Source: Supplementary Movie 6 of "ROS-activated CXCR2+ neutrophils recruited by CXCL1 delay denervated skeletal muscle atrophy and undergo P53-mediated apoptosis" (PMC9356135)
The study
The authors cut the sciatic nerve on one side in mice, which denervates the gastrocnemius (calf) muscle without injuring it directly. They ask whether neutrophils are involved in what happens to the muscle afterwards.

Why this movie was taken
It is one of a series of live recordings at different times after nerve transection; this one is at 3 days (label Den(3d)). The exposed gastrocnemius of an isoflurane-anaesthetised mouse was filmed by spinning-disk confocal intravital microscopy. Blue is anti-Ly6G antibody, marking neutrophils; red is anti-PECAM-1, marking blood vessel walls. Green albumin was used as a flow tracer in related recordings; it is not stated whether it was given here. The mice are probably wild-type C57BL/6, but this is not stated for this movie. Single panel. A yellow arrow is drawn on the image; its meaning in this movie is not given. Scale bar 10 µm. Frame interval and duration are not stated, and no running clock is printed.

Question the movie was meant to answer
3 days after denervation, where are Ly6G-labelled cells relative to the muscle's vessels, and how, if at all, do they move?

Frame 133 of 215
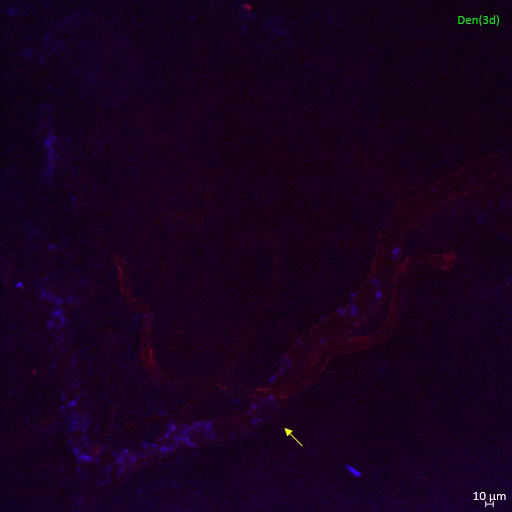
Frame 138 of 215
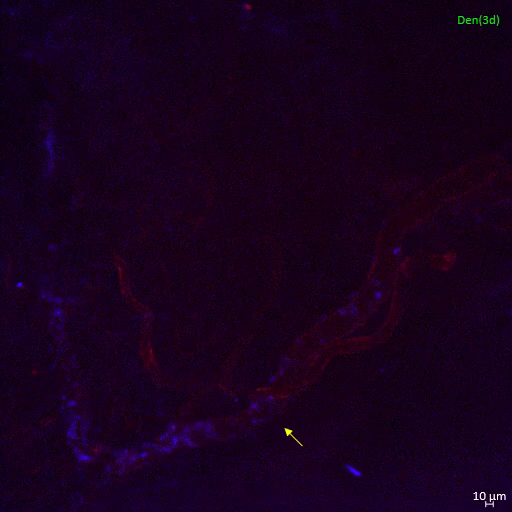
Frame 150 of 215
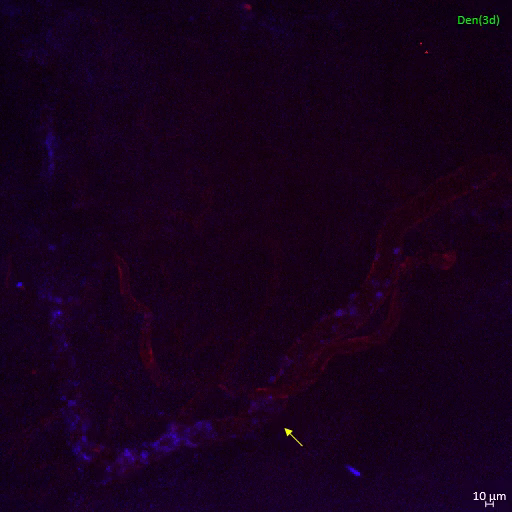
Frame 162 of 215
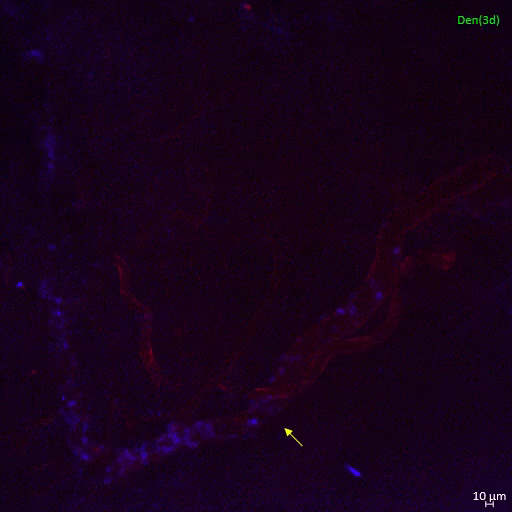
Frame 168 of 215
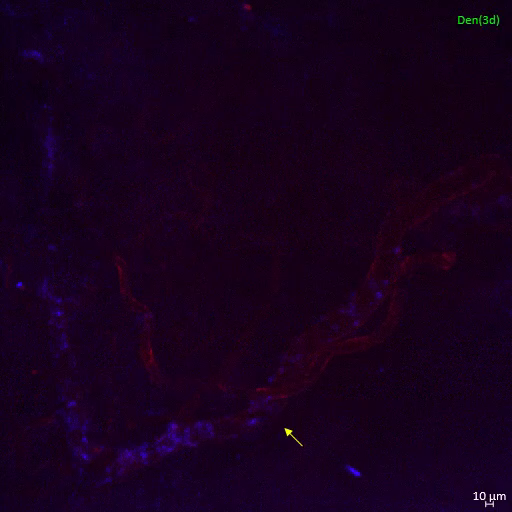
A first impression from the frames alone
The clump changes from separate spots to a ring-like mesh around unlabelled centres. Seen: through about frame 104 the clump is mostly discrete spots. From about 133-138 it shows arcs, and at 150-174 and 192-197 it shows loops about 20 µm across around dark centres roughly the size of one cell. The pattern recurs over many distinct images, so it is not a single noisy image. Inference: neutrophils may surround unlabelled cells (monocytes, platelet aggregates, or endothelial or perivascular cells), may line a small lumen, or may have spread so that the surface Ly6G stain reads as outlines. Early neutrophil-platelet aggregation or extracellular trap formation is a more speculative option.

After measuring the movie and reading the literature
Crowded neutrophils form loops in a muscle vessel
In one movie taken three days after the nerve was cut, two loops of neutrophils around dark gaps appear in one crowded stretch of muscle vessel, and they are more likely gaps between crowded cells than a structure built around something, although no marker was there to test this.

No test here shows what lies inside the loops: the movie is one plane without a flow tracer or labels for other cells or DNA. What follows concerns two loops in one vessel of one movie.

Three days after sciatic nerve section, a stretch of calf-muscle vessel is crowded with Ly6G-labelled neutrophils. The first reader saw separate spots become loops around dark centres.

The loops are seen. After collapsing held frames to 36 distinct images, two recur at fixed positions. Loop M encloses a 60-130 um2 gap, deepest at frames ~144-179. Loop R starts as a hook and closes only late. Drift is at most 0.1 pixel and sharpness is stable, though blue is stored at about half resolution. Within the clump the strict detector fires in 10 of the last 16 windows and 1 of the first 18, so the late onset is right. It is not exclusive: a gap is detected at image 5, and a fainter ring beside the arrow is visible at frames ~61-113, below the strict threshold. Ly6G signal in the clump meanwhile rises 51%.

The favoured explanation, at 68%, is gaps in a filling vessel. R is about as wide as the vessel, its Ly6G signal lies along two edges in line with two PECAM peaks (partly contaminated by bleed-through), and its centre was dark before the rim existed. M's centre later brightened from 53 to 82. Simulated crowds with matched signal give holes as deep as R in 34-41% of runs.

Two measurements go against simple chance crowding. M's depth is reached in at most 1% of runs, and the 5-6 late holes in at most 6%. The simulation used round spots; crawling cells are longer, and that version was not run. For M an enclosed unlabelled cell remains possible, at about 12%.

In other recordings, enclosed gaps were found in 2 of 4 comparable movies: one site repeatedly at 6-12 h and one weak site at 12-24 h; none at 3-6 h or 7 d. Crowding was not counted in those movies.

The paper reports rolling, crawling and accumulation in vessels, not loops. Mast-cell-associated neutrophil hotspots in venules are known. NETs and platelet aggregates could not be tested.

The arrangement is probably ordinary. A z-stack with a flow tracer and mast-cell, monocyte and platelet labels would settle loop M.

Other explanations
1. Neutrophils round an unlabelled cell (monocyte, mast cell, platelet clump): 14%. For: M's gap is cell-sized (9-13 um) and deeper than 99% of random runs; hole number exceeds the null. Against: M's centre later becomes bright, R's centre was dark before its rim. No marker; red cannot help, as residual red-blue correlation is 0.60-0.73.
2. Single spread cells outlined by surface Ly6G: 5%. For: surface stain; might suit M. Against: R at 20-25 um is too large for one mouse neutrophil, and its rim is assembled from spots.
3. Compression, noise, focus or drift: 6%. For: half-resolution blue may join nearby spots and roughen rims. Against: same sites over 5-6 consecutive distinct images each, drift <=0.1 px, stable sharpness.
4. NETs or neutrophil-platelet lattice: 7%. Not testable: no DNA, histone or platelet label. Against, weakly: spots continue to rearrange, and the authors report patent vessels in a separate albumin recording.

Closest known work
Nearest: PMC9356135 (source, opened): the same accumulation inside vessels. Left as new: only the looped arrangement of 2 sites in one movie.
PMC9672103 (opened): neutrophil exit hotspots in cremaster venules, about 70% within 10 um of perivascular mast cells; a precedent for gathering at another cell, but after TNF and during exit, not rings in the passages read.
PMC4010495 (opened): exercise raises rolling, adherent and transmigrated neutrophils in quadriceps; same kind of adhesion in muscle, no denervation, no rings in the passages read.
PMC10777075 (opened): states that single cells in crowded neutrophil clusters often cannot be separated by intravital imaging; its own clusters are in vitro.
PMC4221155 (abstract only, not opened): in vivo NETs with linear and reticular forms.

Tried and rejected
- Held frames as false persistence: 36 distinct images remain and loops recur in them.
- Drift, focus, bleaching: not found.
- Whole-box hole sum: flat, but insensitive to visible loops, so uninformative.
- PECAM-positive centre: centres are lower in red than rims (33-39 against 39-43 where loops exist), but red is contaminated.
- First null had no run with wall placement and mostly too few blobs; a check matched signal. It still fails on M's depth and on hole number.
- First crop cut off loop R; redone in a check.
- A 4 SD detector using the crop's own noise reported only loop M in the images sampled; replaced in checks.
- Not run, no calls left: elongated-cell null, PECAM overlay of the Movie 4 and 5 gaps, cell counts per movie.

